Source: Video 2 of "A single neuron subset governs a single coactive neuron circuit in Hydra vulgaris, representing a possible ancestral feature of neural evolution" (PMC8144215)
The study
The Hydra nerve net contains several groups of neurons, each defined by the neuropeptide genes it expresses. The authors made transgenic Hydra (strain AEP) with a calcium sensor in neurons expressing the neuropeptide gene Hym-176A or one of its paralogs, to find out what these groups do.

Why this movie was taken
It is the overview recording of the Hym-176B line, untreated. GCaMP6s is under the control of Hym-176B regulatory regions, which label a neuron subset in the ectoderm of the body column; a cell brightens when its calcium rises. The live animal is held between two glass slides with a 0.1 mm spacer and can still move. Single greyscale panel, fluorescence dissection microscope. Recording was at 30 ms per frame; the movie is stated to play at 4 x real time. No clock or scale bar is visible in the frames supplied, and the real duration is not stated.

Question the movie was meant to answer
What is the pattern of activity among the labelled neurons over time, and does it have any relation to the animal's movements?

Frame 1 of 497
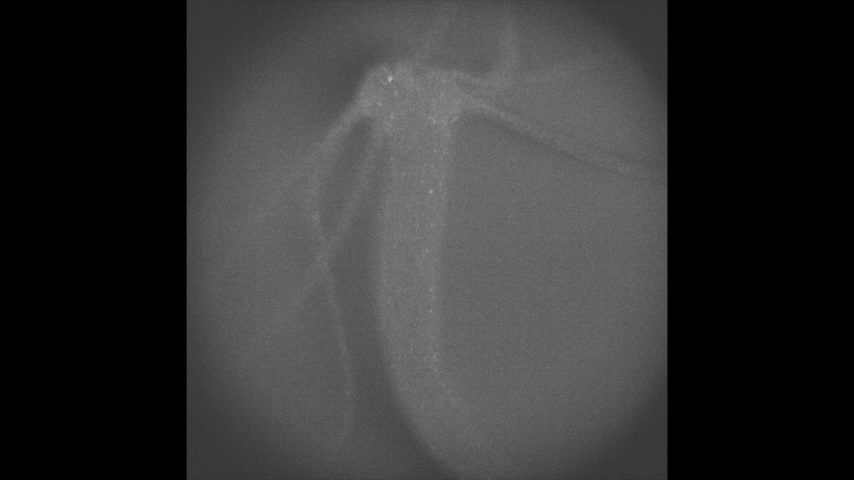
The animal is a Hydra polyp, a two-layered tube with a head ringed by tentacles and a foot at the opposite end, here outside the field. Its epithelial cells are also its muscle: ectodermal cells carry contractile fibres along the body axis and shorten the column, while endodermal fibres run around it. A diffuse nerve net, with no brain, coordinates them. In other Hydra imaging work, separate neuron groups fire as distinct circuits, one of them in synchronous bursts that accompany longitudinal contraction. This line puts GCaMP6s in the Hym-176B neurons of the body-column ectoderm, so the recording can test whether these cells fire singly, in sequence or together, and whether firing relates to movement.

At the start, the polyp is relaxed and extended, with a long, slender, gently curved column and tentacles drawn out thin. The labelled population looks mostly quiet: only small, faint points mark the column, many along one flank, and the brightest spot sits in the head. These points are probably cell bodies at resting calcium, although a single frame cannot separate steady fluorescence from a brief rise. The weak haze over column and tentacles is probably tissue autofluorescence, so it says little about neural activity.

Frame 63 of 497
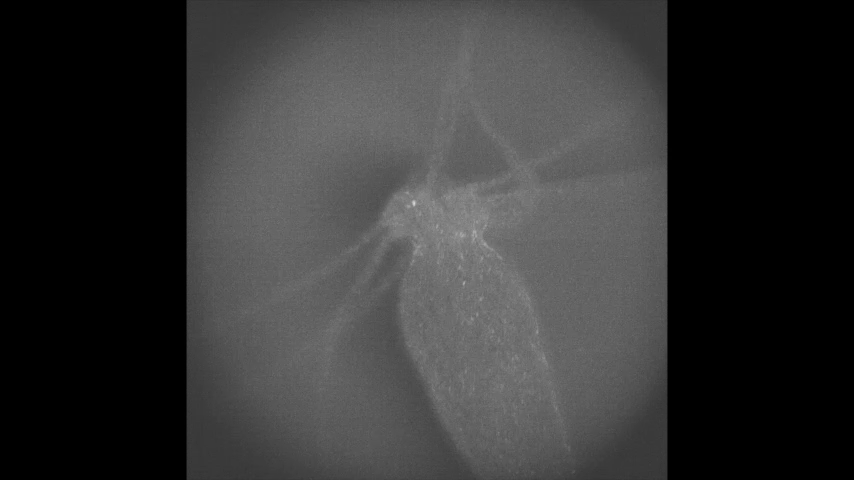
The Hym-176B neurons have now fired together, and the body column has contracted along its length. For the first 43 frames the cells stayed faint while the column only bent a little and the head crept slowly footward. Calcium then rose within about three frames over the whole visible column, in dozens of cells, some as axis-parallel streaks that are probably neurites. The head kept its slow pace as the rise began and sped toward the foot about one frame later (roughly 0.1 s if each frame holds four 30 ms exposures). It went on moving for some 20 frames, covering about a third of the visible column, while the column swelled to roughly twice its width, as a fluid-filled tube does when its ectodermal muscle pulls lengthwise. The tentacles were dragged along but stayed long, so the contraction is mainly in the column, where these neurons lie.

The cells brightened before they were packed closer and dimmed while the column was still shortening, so this is a real calcium rise. The order fits firing driving contraction, although one event cannot prove it. A single joint pulse after a long silence was enough to accompany a large contraction. The bright head spot strengthened only gradually, out of step with the sharp rise, so it is probably not part of this burst.

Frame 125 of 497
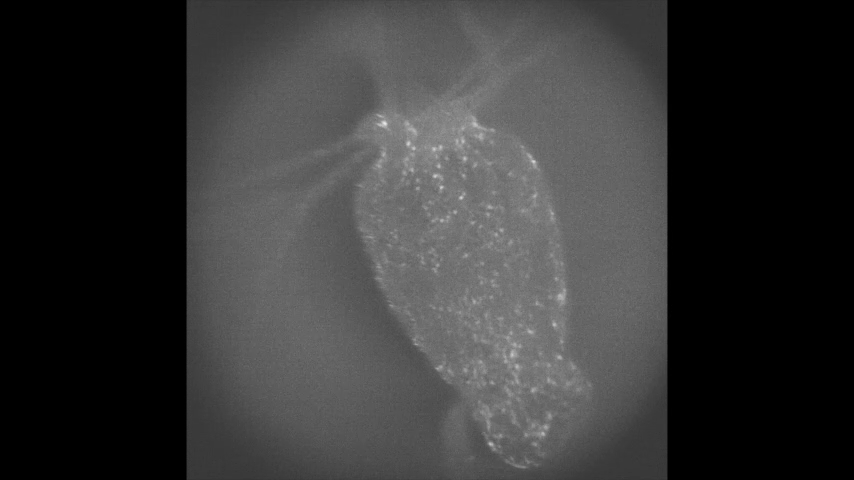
The Hym-176B neurons are firing repeatedly as a group while the column goes on shortening. After the first flash faded, they brightened together along the whole visible column three more times, evenly spaced about 22 frames apart (some 2.6 s). Each rise started before the last had cleared. The dips came without any re-extension, so tissue packing cannot explain these swings. The head had almost stopped before the first of these pulses and sped footward again one frame after it began, which again puts calcium ahead of movement. Spacing between cells along the axis then fell by about 13%, by a further 5% after the second pulse, and by only 1% after the third. In other Hydra work, such pulse trains accompany contraction bursts and ectodermal muscle activity (PMC7452734); here the shrinking steps suggest a column nearing its limit.

The column is now a squat, swollen sac with its lower part in view, crowded with active cells. Streak-like signals have become rounder, as expected if neurons shorten with the epithelium, though movement blur may contribute. Head and tentacles shifted together late on with almost no change in cell spacing, so this was repositioning rather than re-extension. The head spot ignored the first two of these pulses but stepped up with the third, so its separateness is less sure.

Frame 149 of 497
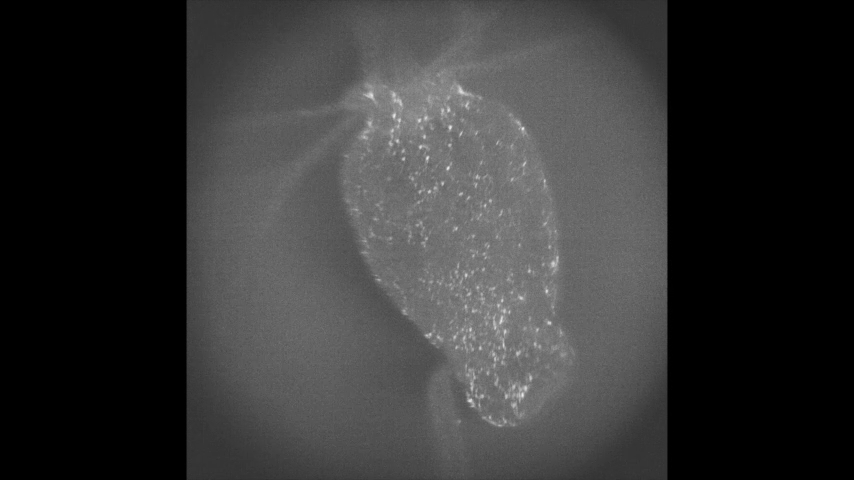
The Hym-176B neurons fired together once more, and their calcium then fell while the column stayed contracted. Cells from below the tentacles to the crowded lower column brightened in step, with no visible travelling wave. They then faded more gradually than they rose, as expected when calcium is cleared and GCaMP6s releases it slowly. Many cells remain above the faint resting level seen at the start, so the burst has probably not ended.

The polyp jerked just after the brightest moment sampled: head and lower end moved the same way, so most of this was displacement of the whole animal, with only slight further shortening. A nearly fully shortened column probably has little room left to contract, and muscle tension can outlast each neural pulse. This order fits firing driving contraction but does not prove it.

With the tissue steadier, short axis-aligned streaks are visible again, so the rounding I described earlier was probably largely movement blur.

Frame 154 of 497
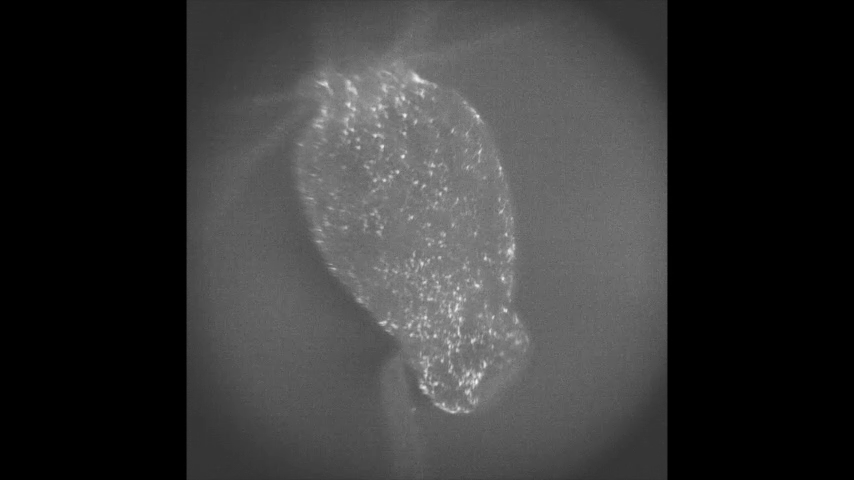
The Hym-176B neurons have probably fired together again: the cells that were fading brightened modestly along the whole column, from just below the tentacles to the crowded lower part, without a visible travelling wave. Faint cells on the bulge beside the lower end also became clearer. Brightness stayed above the previous level once the image was steady, so blur alone is a poor explanation, although a small focus change could add to it. Starting from incompletely cleared calcium, a new pulse would produce this kind of shallow rise.

The column neither shortened nor widened measurably, so this pulse was probably sustaining a contraction near its limit. The large sideways shift is not a contraction: head, column, lower end and blurred appendages moved almost equally, with the cells keeping their spacing. The slide was probably moved to recentre the animal, which means the earlier whole-animal jerk may also have been stage movement and is weak evidence for firing driving contraction.

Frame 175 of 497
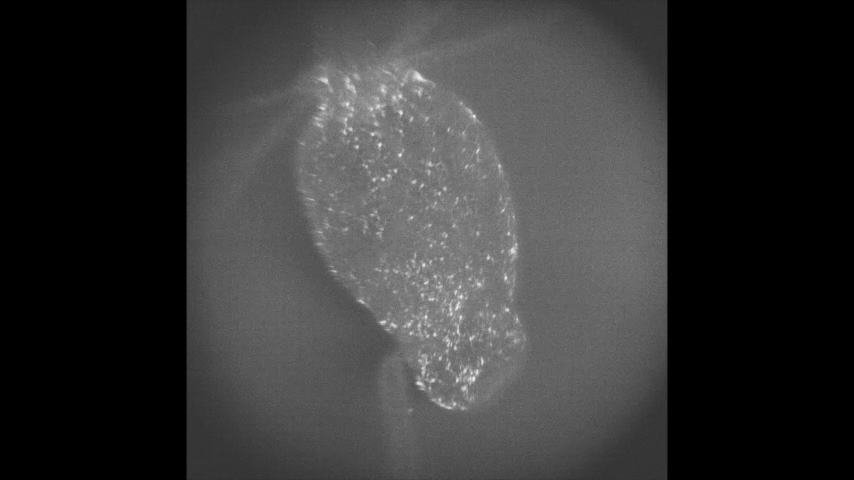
The Hym-176B neurons let their calcium fall slowly between pulses, then fired together again. From below the tentacles to the lower column, the cells faded gradually while keeping nearly the same positions, so tissue packing or displacement cannot explain the loss. At the end of the interval many brightened again within one short step, most clearly just below the tentacles and in the crowded lower column. The rise is modest, as expected for a pulse added to incompletely cleared calcium.

The column stayed squat throughout, but it was not still. It shortened a little more, by less than 1%, early in the fade; then the upper column began to lengthen and narrow by about 1% shortly before the new pulse. Relaxation is therefore just starting, well after calcium began to fall, so the muscle does not let go as quickly as the neuronal signal falls. Re-extension probably also needs the endodermal circular fibres to squeeze the tube longer. The lower end was already drifting slightly toward the head before the pulse, so this drift is not a twitch caused by it, and the time after the pulse is too short to show a response. The head spot brightened with the column cells this time, so its independence remains uncertain.

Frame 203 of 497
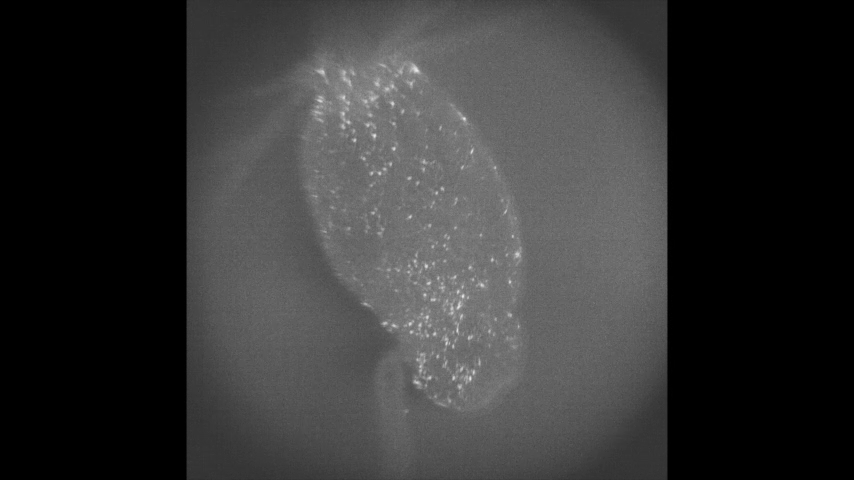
The Hym-176B neurons have gone without a visible new pulse, and the contraction is easing. After the rise at the end of the last interval, calcium fell steadily along the whole column. The dimmest cells dropped almost out of sight while the brightest stayed visible at matching positions, as expected if GCaMP6s decays everywhere from different peak or resting levels. This gap is longer than the previous one, so the burst is probably slowing or ending.

The lengthening that had just begun stopped within a frame or two of that last pulse and stayed stopped for about 10 frames, roughly 1 s. It then resumed faster: late in the interval the upper column lengthened by about 3% and narrowed by about 4%, and the notch beside the lower bulge smoothed out. Lengthening with narrowing suggests that longitudinal muscle is losing tension, perhaps helped by endodermal circular fibres. The pause fits one pulse briefly renewing that tension, with relaxation following as its effect wears off.

The bright head spot dimmed along with the column cells, which weakens my earlier case for its independence.

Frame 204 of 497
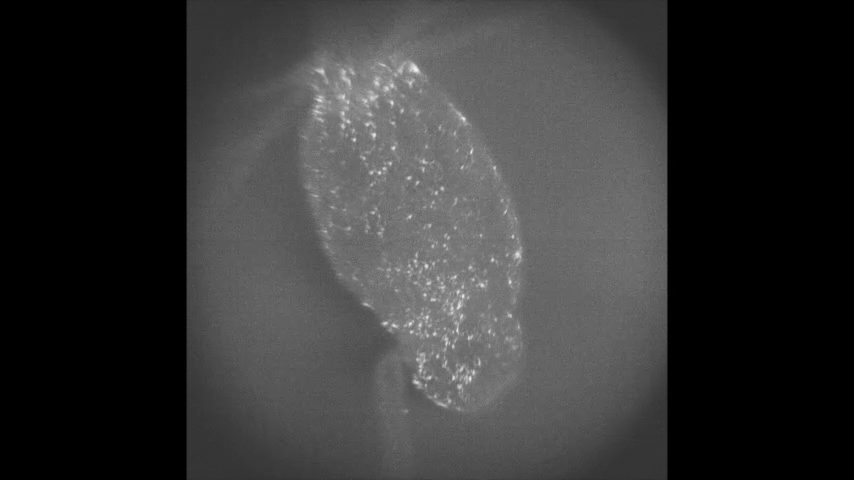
The Hym-176B neurons are starting another joint pulse, so the burst has not ended as I suggested, only slowed. Within a single movie frame, cells brightened from just below the tentacles to the lower column. Faint cells along both flanks and on the lower bulge reappeared, with no visible travelling wave. Such near-simultaneity suggests a tightly coupled circuit, though conduction faster than one frame would look the same.

The cells kept almost the same positions and spacing, and the column did not measurably shorten. Tissue packing therefore cannot explain this rise, and a focus change is unlikely to brighten cells so widely without altering their sharpness. Calcium has risen before any clear contraction from this pulse, which is the order expected if firing drives the muscle. One step cannot prove it, and a twitch has yet to be seen.

The head spot brightened too, further weakening the case that it is independent.

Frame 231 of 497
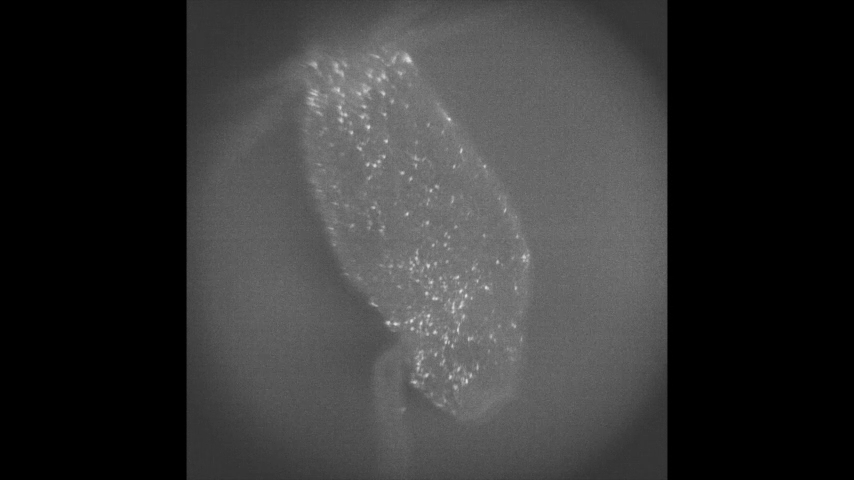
The Hym-176B neurons are letting their calcium fall again after that pulse, and the polyp is slowly re-extending. No further joint rise is evident. Signal faded along the whole column: faint cells on the flanks and lower bulge were lost first, while brighter cells below the tentacles and in the lower column persisted.

The pulse produced no visible shortening, but it did act on the movement. The upper column had been creeping headward steadily; within about three frames of the pulse (roughly 0.3 s) the creep slowed to a fraction of its speed, and it recovered only after about 10 frames. The head and lower end then moved apart, the upper column lengthened by about 3% and narrowed by about 6%, and the flank notch smoothed out. The same slowing followed the pulse before, so each pulse probably renews longitudinal tension for about a second, too weakly to shorten the tube but enough to hold it.

Endodermal circular fibres may be squeezing the upper column and displacing gut fluid footward, but passive recoil could contribute. Longer spacing between pulses probably allows this relaxation.

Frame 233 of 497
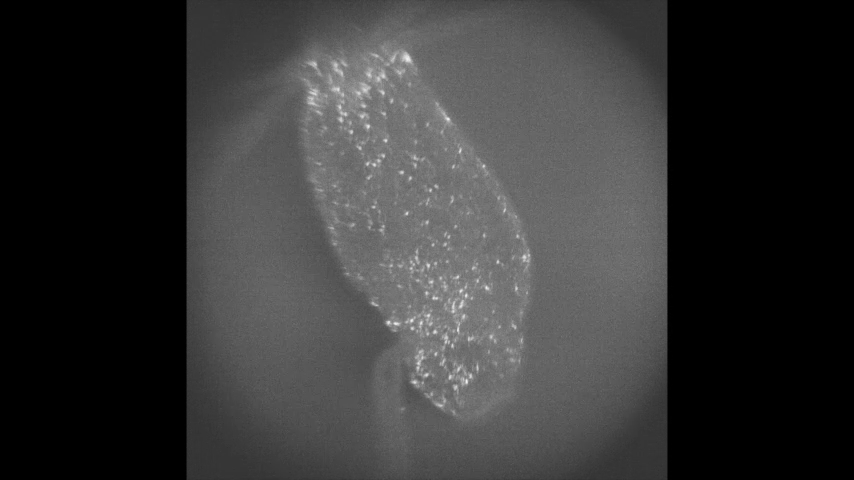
The Hym-176B neurons have started another joint pulse, interrupting the slow calcium fall. Over two movie frames, cells brightened from just below the tentacles to the crowded lower column. Faint cells along both flanks and beside the lower end came back, and the bright head spot rose with them. No travelling wave is visible, again consistent with one tightly coupled circuit, or with conduction too fast to see here.

Matching cells kept almost the same positions and spacing, and the column did not measurably shorten, so tissue packing cannot explain the rise. Signals just below the tentacles also look more smeared, possibly from slight head movement or a focus change. The interval is too short to show whether the pulse will cause a twitch or halt re-extension.

The gap since the last pulse is close to the one before it, so the burst seems to have settled into a slower rhythm rather than continuing to slow toward its end.

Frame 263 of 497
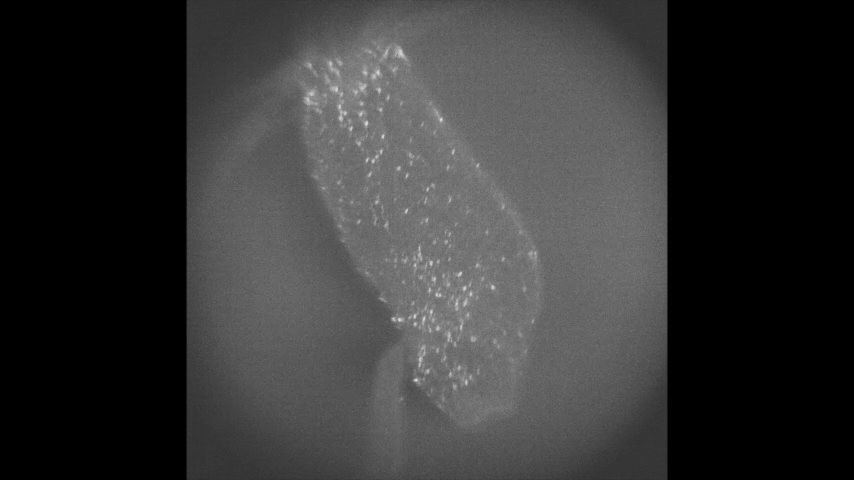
The Hym-176B neurons are clearing calcium after the latest pulse, and the polyp is re-extending further. Signal fell gradually from just below the tentacles to the lower column. Faint cells along the flanks and beside the lower end nearly disappeared, while brighter ones persisted at matching positions. Brief smearing partway through came with a small jolt of the whole animal, so it was motion or defocus rather than a new pulse.

The pulse again caused no visible shortening, but the headward creep of the upper column stopped within about three frames and stayed nearly stopped for at least 10. Lengthening then resumed, slightly and mainly in the lower column, about 2% there, while the upper column narrowed by about 6% and its widest part stayed toward the foot. This is the third pulse in a row followed by such a halt, which strengthens the idea that each one briefly holds longitudinal tension. Widely spaced pulses evidently do not prevent relaxation, perhaps because tension decays too far between them to sum.

No new joint rise is evident, although the gap now roughly matches the previous two. Whether the rhythm is slowing or the next pulse is imminent remains open.

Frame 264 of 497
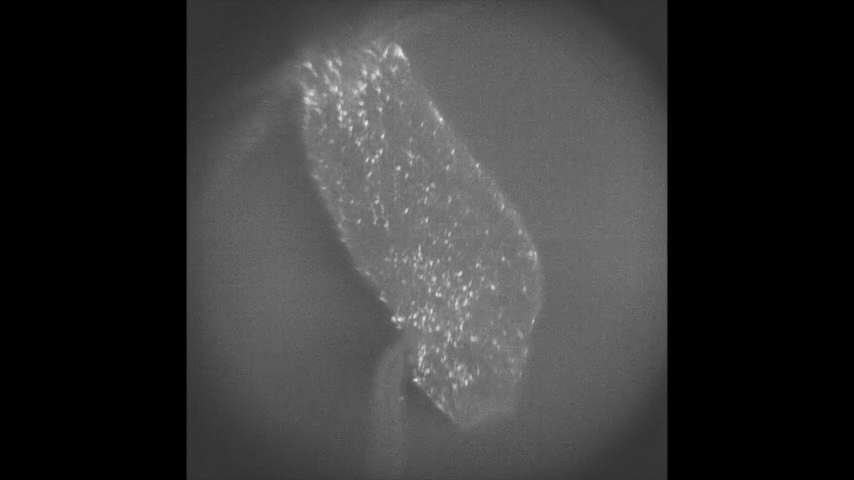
The Hym-176B neurons are starting another joint pulse, which settles the question left open last time: the rhythm has held rather than stopped. Within one movie frame, cells brightened modestly from just below the tentacles to the lower column. The clearest gain is in faint cells along the flanks and beside the lower end, where calcium had fallen almost to background. No travelling wave is visible.

Cells kept their positions and spacing and the column kept its length, so neither packing nor contraction explains the rise. The bright head spot strengthened slightly too, again moving with the column cells.

This is the third successive gap of nearly equal length, which points to a regular pacemaker, perhaps within this circuit or in neurons that drive it. The pulse begins in a column that is already partly re-extended, so any twitch should now have more room to show. One frame is too short to tell.

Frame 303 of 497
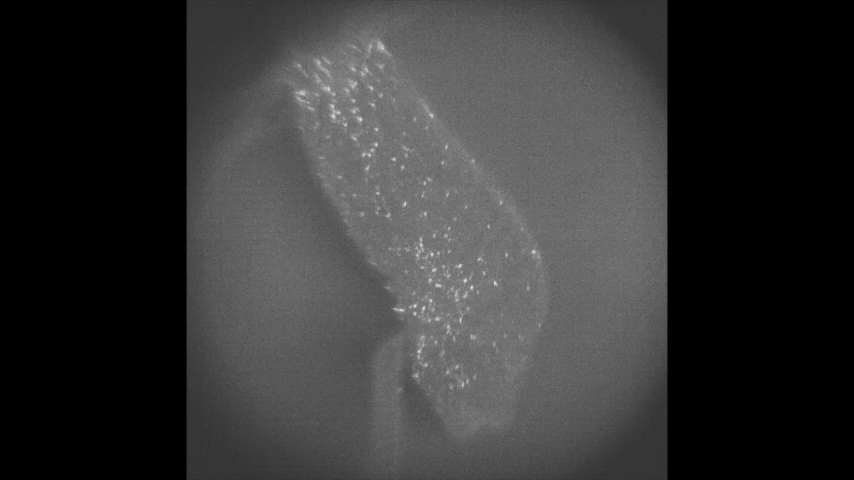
The Hym-176B neurons have gone quiet for longer than at any point since their regular pulsing began, and the polyp keeps re-extending. After the last joint pulse, calcium fell steadily from just below the tentacles to the lower column. Faint cells along both flanks and near the lower end were lost first, while the brightest persisted at matching positions, and the head spot dimmed too. With no new joint rise, the gap is now about a quarter longer than the previous ones, so the pacemaker I inferred has slowed or stopped.

The pulse again brought no visible shortening, only a slowing of the re-extension for about 10 frames, although the column had room to shorten. Isolation alone is a poor explanation, because the very first pulse, after an even longer silence, was followed by a large contraction. The muscle may respond less soon after a burst, or another input may have helped start that contraction. Later the head and lower end drew apart. The lengthening was mostly in the lower column, about 7% near the foot, while the upper column narrowed by about 4% without lengthening. Longitudinal muscle near the foot is probably relaxing now, with endodermal fibres or passive recoil helping to lengthen the tube.

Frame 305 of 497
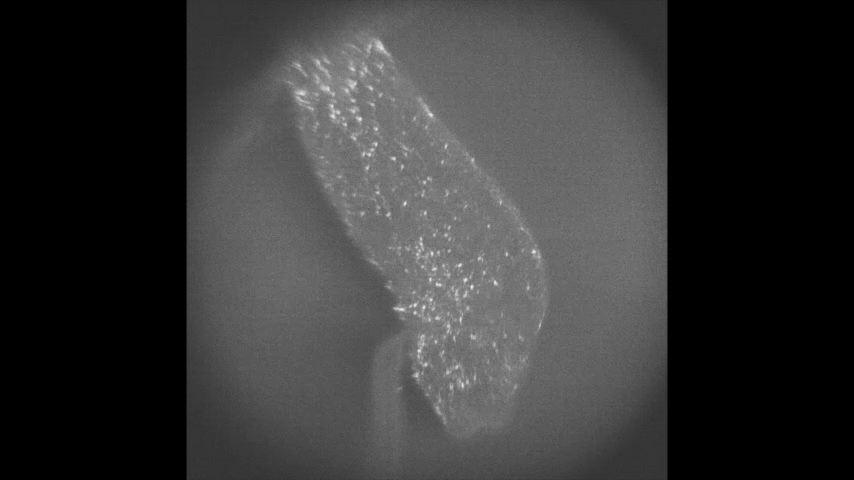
The Hym-176B neurons have fired together again, so the pacemaker I inferred had slowed rather than stopped. The silence before this pulse was about a quarter to a third longer than the earlier, nearly equal gaps, which probably means that excitatory drive to the circuit is waning as the burst winds down.

Calcium rose across the column in the first movie frame and a little further in the next, from just below the tentacles to the lower column. The recovery is clearest in faint cells along both flanks and near the lower end, where thin, axis-aligned streaks, probably neurites, reappeared. The extreme lower tip stayed dim, so it probably holds few labelled cells. No travelling wave is visible, so even after a longer rest the population is still recruited as a unit.

Cells kept their positions and the column its length, so packing cannot explain the rise. Whether the pulse will pause re-extension is not yet visible.

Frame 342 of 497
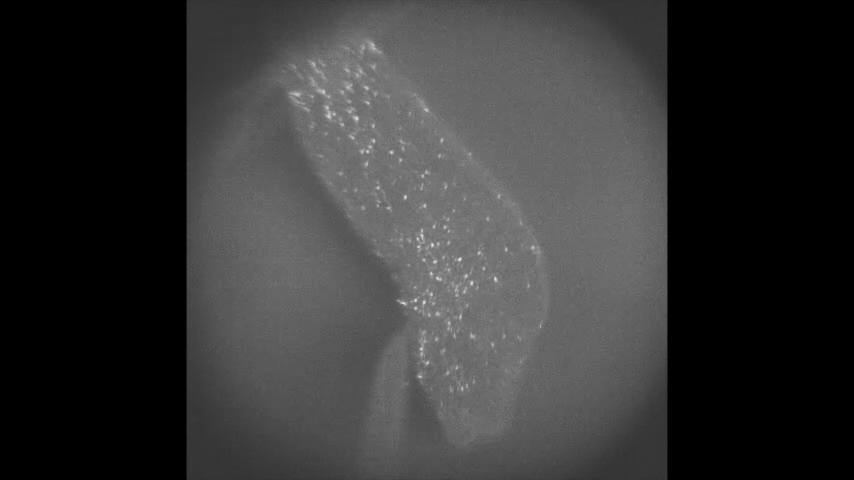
The Hym-176B neurons are clearing calcium after that pulse, and the polyp is still re-extending, now mainly in its lower column. Signal faded steadily from just below the tentacles to the lower end. The flank cells and thin streaks were lost first, while the brighter cells persisted at matching positions. No new joint rise is evident after nearly as long as the previous, lengthened gap, so the slower rhythm may be holding or the burst may be ending.

The pulse stopped the headward creep within a few frames and was followed by a barely visible retraction: the head moved very slightly footward and the upper column packed by 1 to 2% within 10 frames, while cells in the lower column were displaced footward. The extreme lower tip hardly moved at first. Later it crept away as mid-column cells shifted toward the head, so cells in the lower column spread apart lengthwise by about 6% and that region narrowed by about 3%. Longitudinal muscle near the foot is probably releasing tension, after the upper column relaxed earlier. Gut fluid driven footward could also stretch this region, but fluid flow cannot be seen here.

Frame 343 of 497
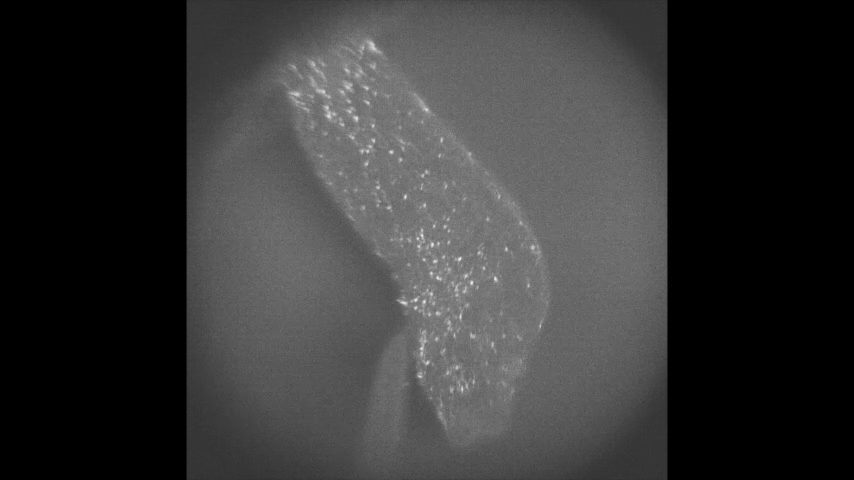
The Hym-176B neurons are starting another joint pulse, so the slower rhythm is holding rather than dying away. The gap before it nearly equals the previous lengthened one, which suggests that the pacemaker stepped down to a lower rate. That weakens my suggestion that drive to the circuit was steadily waning.

Within one movie frame, calcium rose from just below the tentacles to the lower column. Faint cells along both flanks reappeared, and thin axis-aligned streaks, probably neurites, came back around cells in the lower column and along its edge toward the foot. The lower tip itself stayed dim, again suggesting few labelled cells there. Already bright cells gained less, and no travelling wave is visible.

Matching cells kept their positions and the column kept its length, so packing or contraction cannot explain the rise. Neurons in the newly stretched lower column joined the rest, so re-extension has not uncoupled them. Any muscle response has yet to show.

